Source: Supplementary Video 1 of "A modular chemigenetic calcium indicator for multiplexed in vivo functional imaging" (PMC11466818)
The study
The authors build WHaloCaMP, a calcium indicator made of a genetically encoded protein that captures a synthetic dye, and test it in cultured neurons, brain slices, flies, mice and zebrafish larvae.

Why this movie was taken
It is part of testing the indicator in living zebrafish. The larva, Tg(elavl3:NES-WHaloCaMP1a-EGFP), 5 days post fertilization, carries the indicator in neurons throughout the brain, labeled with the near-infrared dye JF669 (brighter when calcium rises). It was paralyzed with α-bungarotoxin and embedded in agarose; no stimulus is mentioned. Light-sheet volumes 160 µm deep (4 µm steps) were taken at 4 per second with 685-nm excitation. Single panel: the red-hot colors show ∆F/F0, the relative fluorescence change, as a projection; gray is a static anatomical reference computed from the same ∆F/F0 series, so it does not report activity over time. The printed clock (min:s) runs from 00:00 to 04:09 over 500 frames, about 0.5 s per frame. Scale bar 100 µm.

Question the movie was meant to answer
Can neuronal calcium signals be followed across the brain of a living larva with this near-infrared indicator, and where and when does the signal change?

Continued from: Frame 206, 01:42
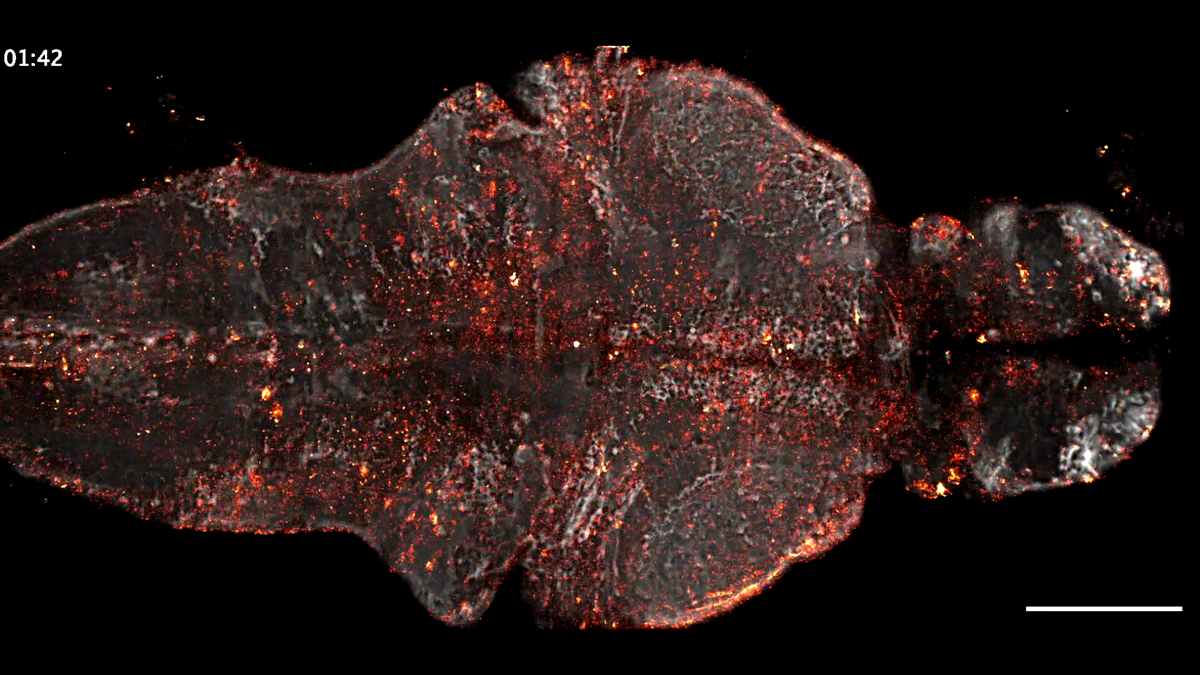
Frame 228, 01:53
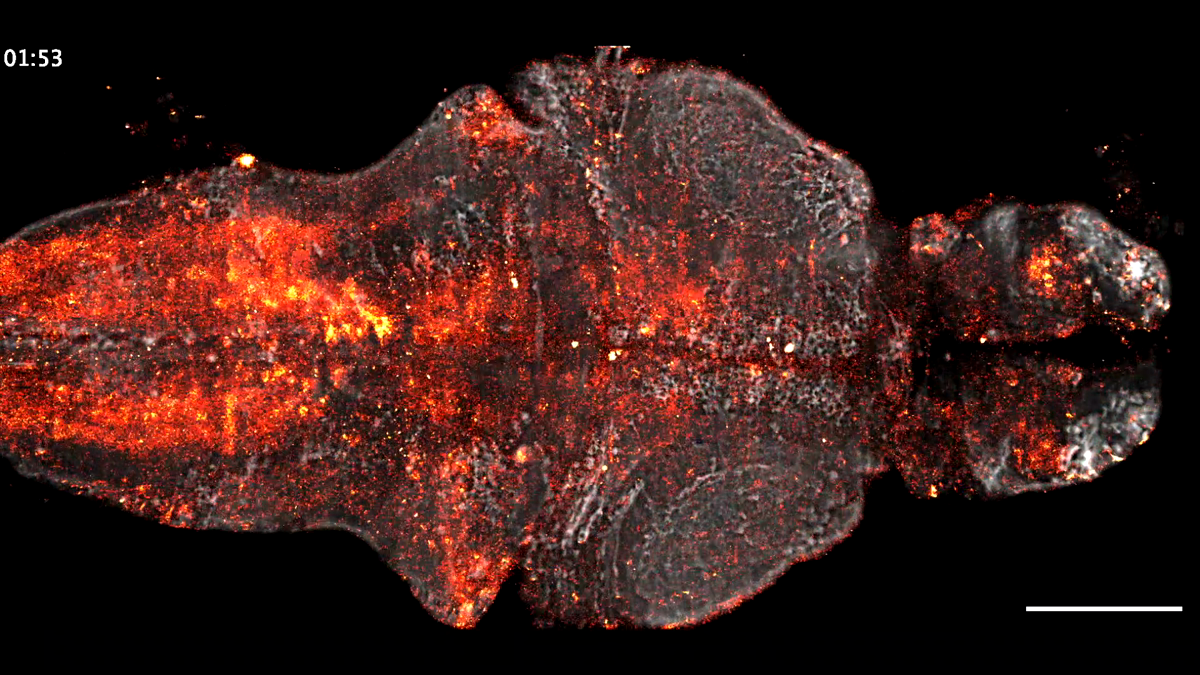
The hindbrain passes through motor-like states in which the dominant rostral side switches twice. At 01:43 both caudal halves burst strongly with the medial rostral group on its usual side, the cerebellum and a midbrain patch; the caudal signal drops quickly while rostral cells linger to 01:44. At 01:47 weak lateral caudal bands appear without that group. The cerebellum and adjoining lateral hindbrain then activate on the opposite side by about 01:49.

Between 01:50 and 01:52 a string of medial rostral cells on that opposite side is bright during three moderate bilateral bursts, and the usual group is nearly dark. The cells stay active between the bursts, so they persist longer than the caudal neuropil.

By 01:53 those cells have dimmed, the usual rostral group is intense again, and both caudal halves are far stronger. This is the clearest side switch so far. In other larvae, antiphasic anterior hindbrain populations bias turns, possibly through mutual inhibition (PMC4841782); release from such inhibition could explain it here, but the cells' identity is unproven.

The tecta stay mostly low, so strong tectal recruitment is not required. The telencephalon brightens only modestly while one putative habenula dims.

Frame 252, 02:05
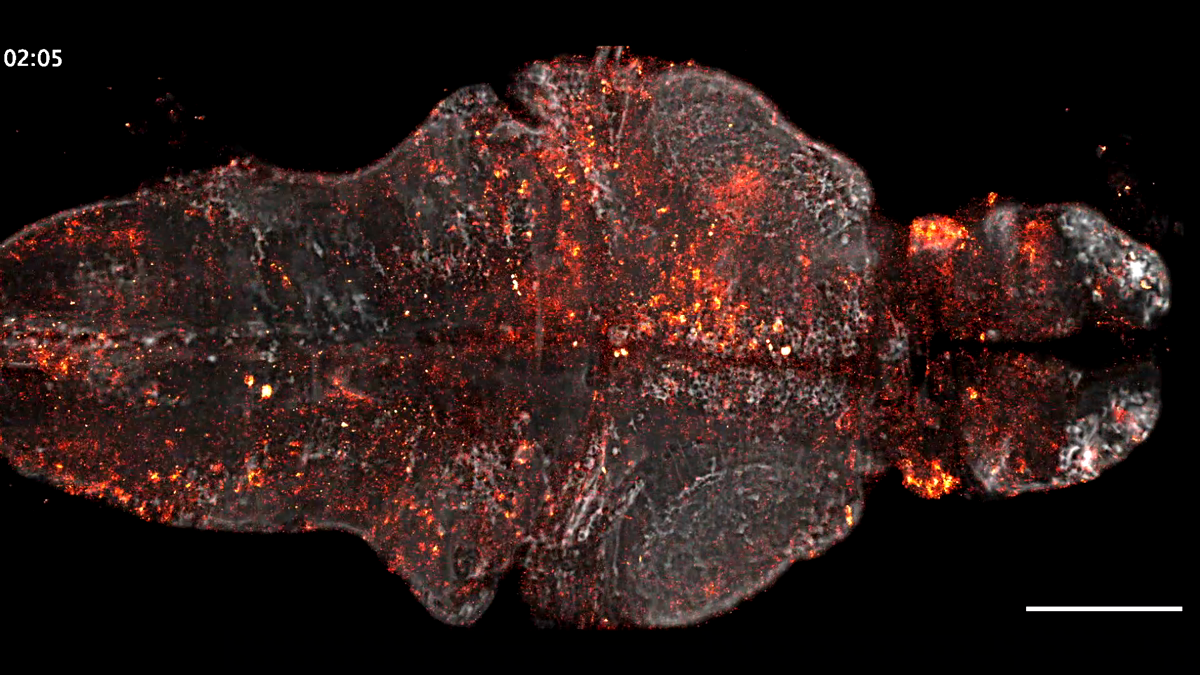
The bilateral hindbrain state fades through two weaker bursts, and after a lull a differently built event replaces it. Lateral caudal bands and a rostral medial patch are active at 01:55, a fainter rise follows at 01:56, and the hindbrain is then quiet. A tight lateral cluster in the caudal hindbrain activates on one side at 01:57, weakens, then returns larger at 02:01 with a few paramedian cells.

A neuropil patch in the opposite tectum brightens at 02:02. About half a second later both hindbrain sides carry narrow longitudinal bands, probably axon tracts or lateral neuropil, followed within another half second by many discrete medial cell bodies and a row of cells along the clustered side's edge. The usual medial rostral group is almost silent. Unlike the diffuse 01:53 event, this suggests another hindbrain population, perhaps including cranial (possibly vagal) motor neurons. Most of it is dim by 02:05, but two paramedian cells stay bright.

The tectal patch peaks at 02:04, then fades as individual periventricular cells stand out, again fitting slower somatic clearance or continued firing.

The telencephalon rises bilaterally at 02:01, before this event, and has largely dimmed by 02:03, again showing a separate schedule. Both putative habenulae stay active, one intensifying.

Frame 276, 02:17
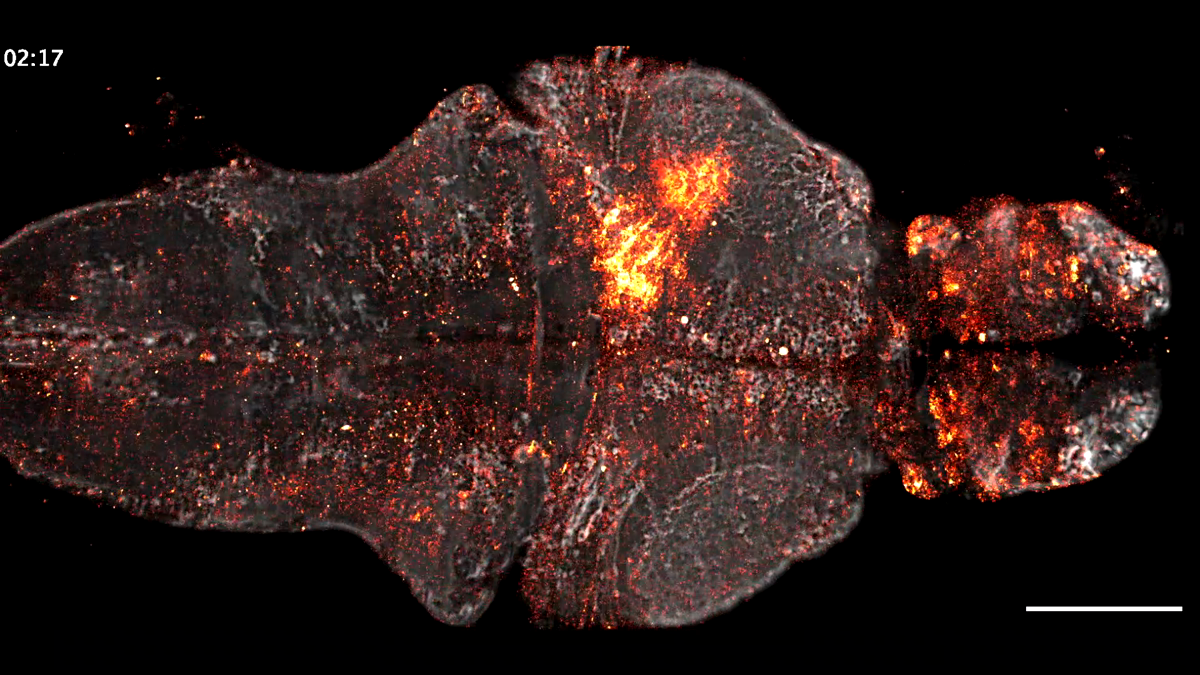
One more motor-like burst occurs, and then the tecta take turns firing compact assemblies over a quiet hindbrain. At 02:06 both caudal halves rise together with the medial rostral group on its usual side and diffuse signal in the midbrain; half a second later the caudal signal has largely gone, while the rostral cells stay bright for about another second.

At 02:07 periventricular cells and a neuropil patch activate in the previously quieter tectum. By 02:09 only a few of its cells stay bright, while the opposite tectum's rostral patch is active again. There neuropil outshines the cell bodies, so slow somatic clearance cannot explain every such difference; axonal input or subthreshold dendritic calcium may contribute.

A small caudolateral patch follows in that tectum at 02:11 and lasts to about 02:13, as diffuse signal appears in the lateral hindbrain. After a lull, the same tectum fires intensely at 02:17, with cells and neuropil both caudal to its 02:09 assembly. This joint shift fits topographic wiring, in which neighbouring cells send neurites to matching neuropil; known larval assemblies can arise without retinal input (PMC6021757).

The telencephalon rises and falls several times and is high again at 02:17 with many discrete cells, although the hindbrain stays quiet after 02:07.

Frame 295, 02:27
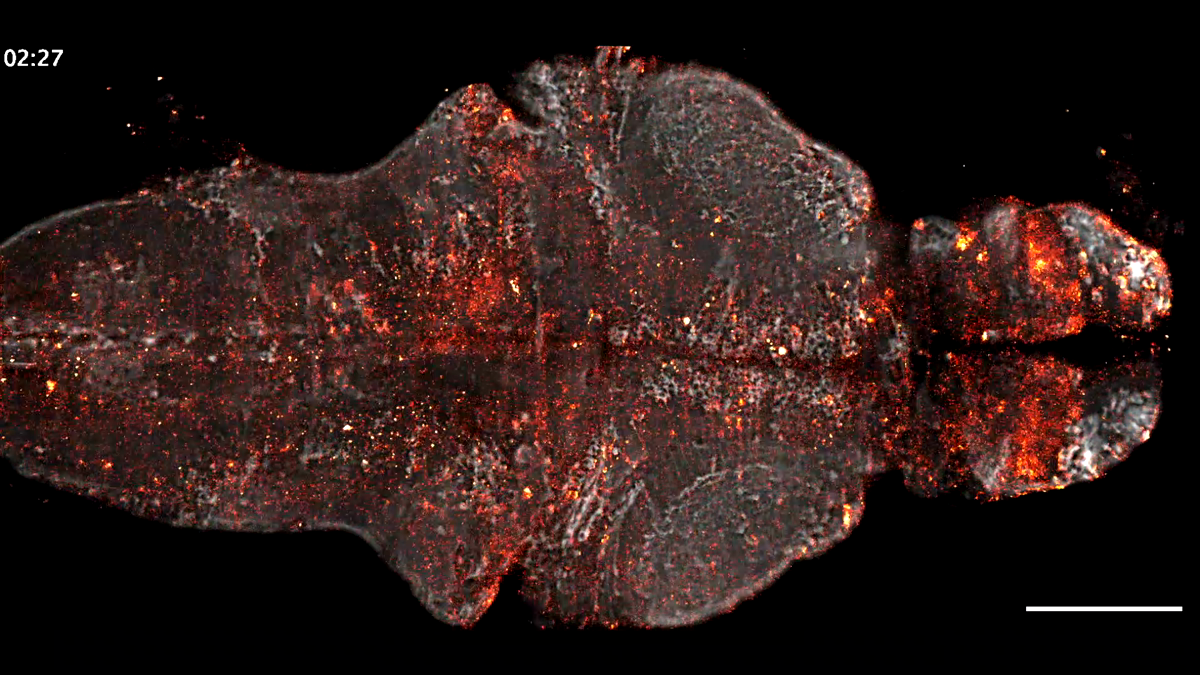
The tectal assembly gives way to a strong bilateral hindbrain response, with the order resolved. The tectum fires at 02:17 over a quiet hindbrain. A second later both caudal halves burst together with an intense medial rostral group on the tectum's side, as the tectal signal begins to fade. Known tectobulbar projections could carry this drive, but one sequence does not prove causation, and this rostral side has dominated most bursts whether or not the tectum fired.

The rostral cells fade slowly through weaker bursts at 02:20 and 02:21. At 02:22 one of the strongest bursts so far follows: both caudal halves, the rostral group, an oblique band to the cerebellum, both cerebellar lobes and a diffuse patch of same-side midbrain and tectum rise within half a second. No compact tectal assembly precedes it, so it needs no new tectal trigger. Reusing one side resembles the direction persistence of known larval turning circuits; recurrent excitation could bias successive fictive turns.

Caudal signal falls by more than half within a second, while the rostral group is still visible at 02:24 and the opposite cerebellum remains active to about 02:26, perhaps processing a motor copy. By 02:27 the hindbrain is nearly quiet. The telencephalon has brightened bilaterally as both putative habenulae dim, so these forebrain regions again separate.

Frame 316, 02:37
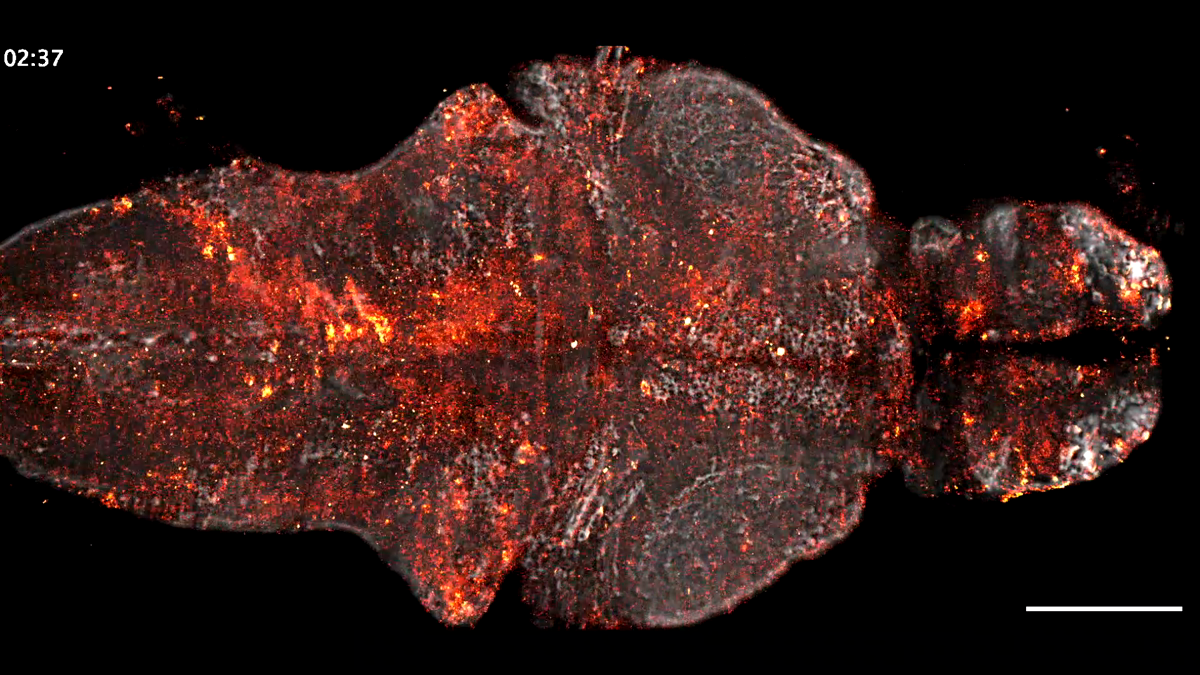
A tectum-then-hindbrain sequence like that of 02:17–02:18 recurs, consistent with a tectal assembly helping to trigger a motor-like event. A few periventricular cells in one tectum activate at 02:30–02:32. At 02:34 a neuropil patch brightens there, and by 02:35 many cells fire with it, consistent with recurrent excitation igniting an ensemble, while the hindbrain remains quiet. The assembly is already fading when, about 1.5 seconds after its peak, both caudal hindbrain halves burst together at 02:36 with the medial rostral group on the tectum's side, an oblique band to the cerebellum and both cerebellar lobes.

The caudal signal falls within about a second. By 02:37 the bright remnant is one-sided: the medial rostral group and an oblique row of cell bodies reaching the lateral hindbrain, probably linked premotor or motor populations that clear calcium slowly or keep firing.

The tectum is not the only precursor, however. Two paramedian neurons and a rostral medial patch on the opposite side switch on by 02:34, so a shared upstream drive remains possible.

The telencephalon has declined by 02:29–02:30, while one putative habenula brightens, then dims by 02:37.

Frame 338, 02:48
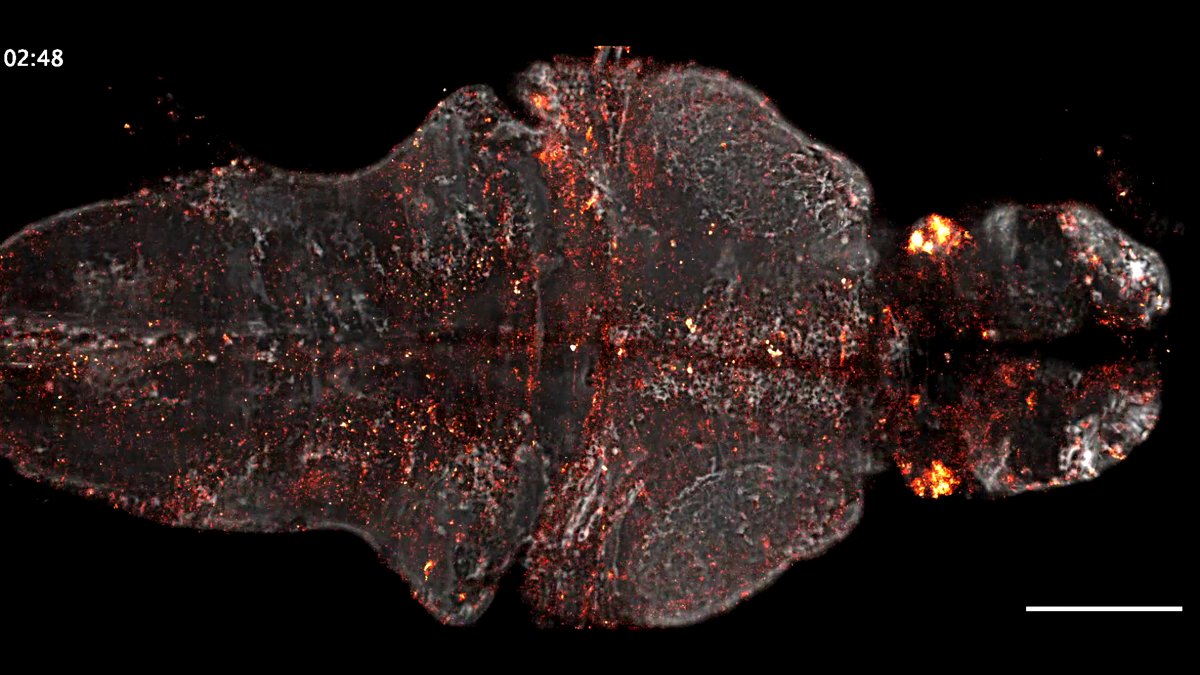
The premotor network shuts down, and the forebrain then takes over with a slow, paired rise in the putative habenulae. By 02:39 nearly all hindbrain and cerebellar calcium has cleared, while the telencephalon stays moderately active on both sides. One putative habenula begins to rise around 02:39, a few cells switch on in the other from about 02:41, and by 02:48 both lobes are intensely active. This uneven build-up takes about nine seconds, against half a second or less for hindbrain onsets, suggesting gradual recruitment and sustained firing. Habenular neurons are known to fire spontaneously in resting larvae (PMC9450562), but nothing here links the rise to behaviour.

The telencephalon declines bilaterally meanwhile, so it does not simply co-activate with these lobes; inhibition or ending input could explain the opposite trends.

In the hindbrain, only brief local ensembles appear: a one-sided group near the cerebellum at 02:42–02:43, gone by 02:45, then a small, weaker caudal lateral cluster on the opposite side. Several seconds of strong habenular activity pass here without a motor-like event.

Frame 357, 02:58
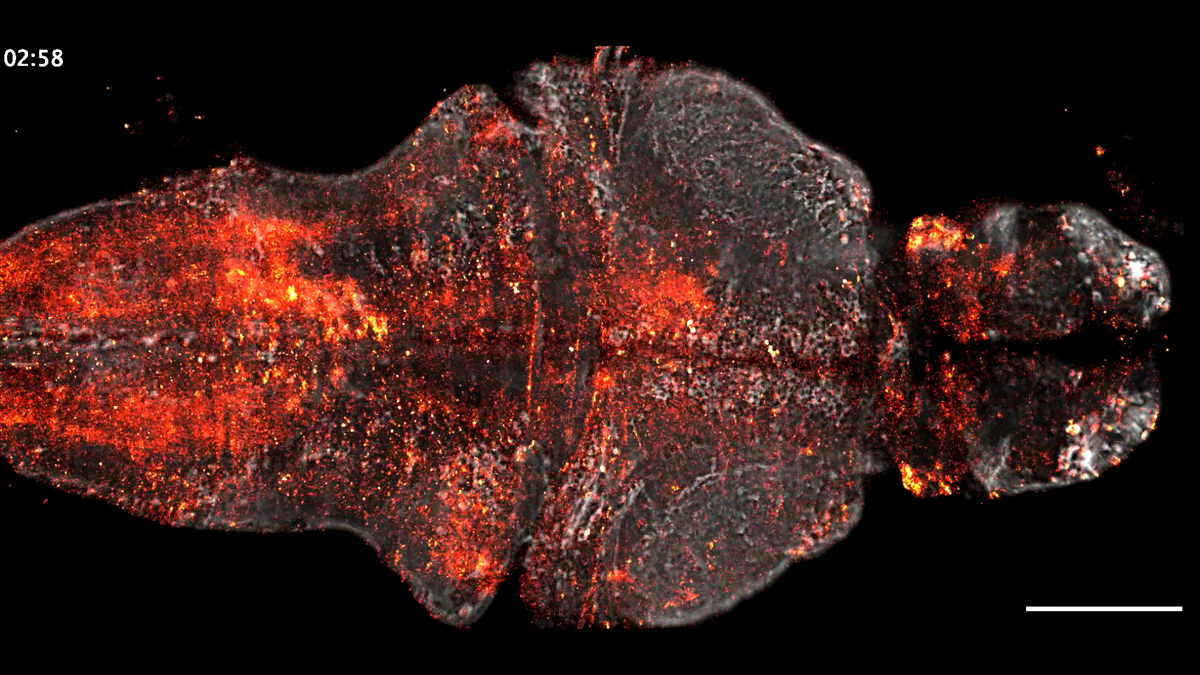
The premotor network fires a pair of bursts and then, eight seconds later, a single one, all favouring the same side. At about 02:49 and 02:50 both caudal hindbrain halves rise together with an intense medial rostral group and a midbrain patch on one side, and both cerebellar lobes join. About 1.5 seconds later most of this has collapsed. Only the rostralmost cells of that group stay bright; they fade by 02:53 and are silent by 02:55, so persistence is greatest at the group's rostral end, perhaps through local recurrent excitation or slower somatic clearance.

By 02:58 the same rostral group and midbrain patch are active again, with strong caudal neuropil on both sides and the opposite cerebellar lobe. Because calcium was near baseline in between, continuous strong firing there did not visibly hold the side preference; subthreshold bias, upstream input or a fixed asymmetry could. No tectal assembly is evident beforehand.

The putative habenulae are intense through the first bursts. One is still near its maximum at 02:58 and the other only modestly lower, so bursts can occur while these lobes are highly active. The telencephalon stays low on both sides, so it is not required.

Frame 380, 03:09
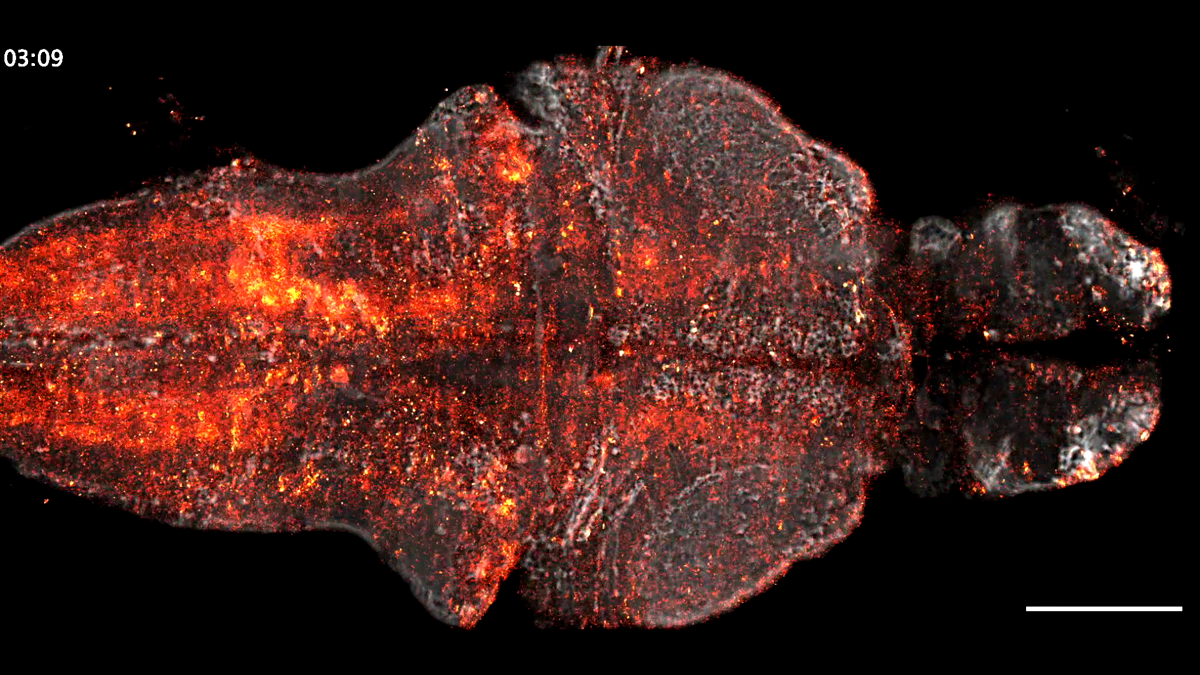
The hindbrain falls silent, then passes from a tectal assembly through a crossed partial response to two stronger bursts favouring the same side. By 03:00 calcium has cleared from the premotor network. At 03:01 a neuropil patch and some periventricular cells fire in the tectum on the favoured side while the hindbrain is quiet. A second later, as that assembly fades, a caudal lateral cluster activates on the opposite side. Only after another second do both caudal halves rise weakly, followed at 03:04 by the favoured-side medial rostral group. The tectum leads again, but recruitment is partial and two seconds late, so a direct trigger is doubtful.

The rostral group has almost faded by 03:05. At 03:06 a full bilateral burst follows, with that group intense and both cerebellar lobes active, and it decays over the next two seconds. Calcium is near baseline when a stronger burst comes at 03:09. The side preference therefore survives quiet gaps, which suggests a bias outside visible firing or a fixed asymmetry.

The putative habenulae fade from 03:03, are weak by 03:06 and dim at 03:09, as is most of the telencephalon, so high activity in these lobes is not required for a motor-like event.

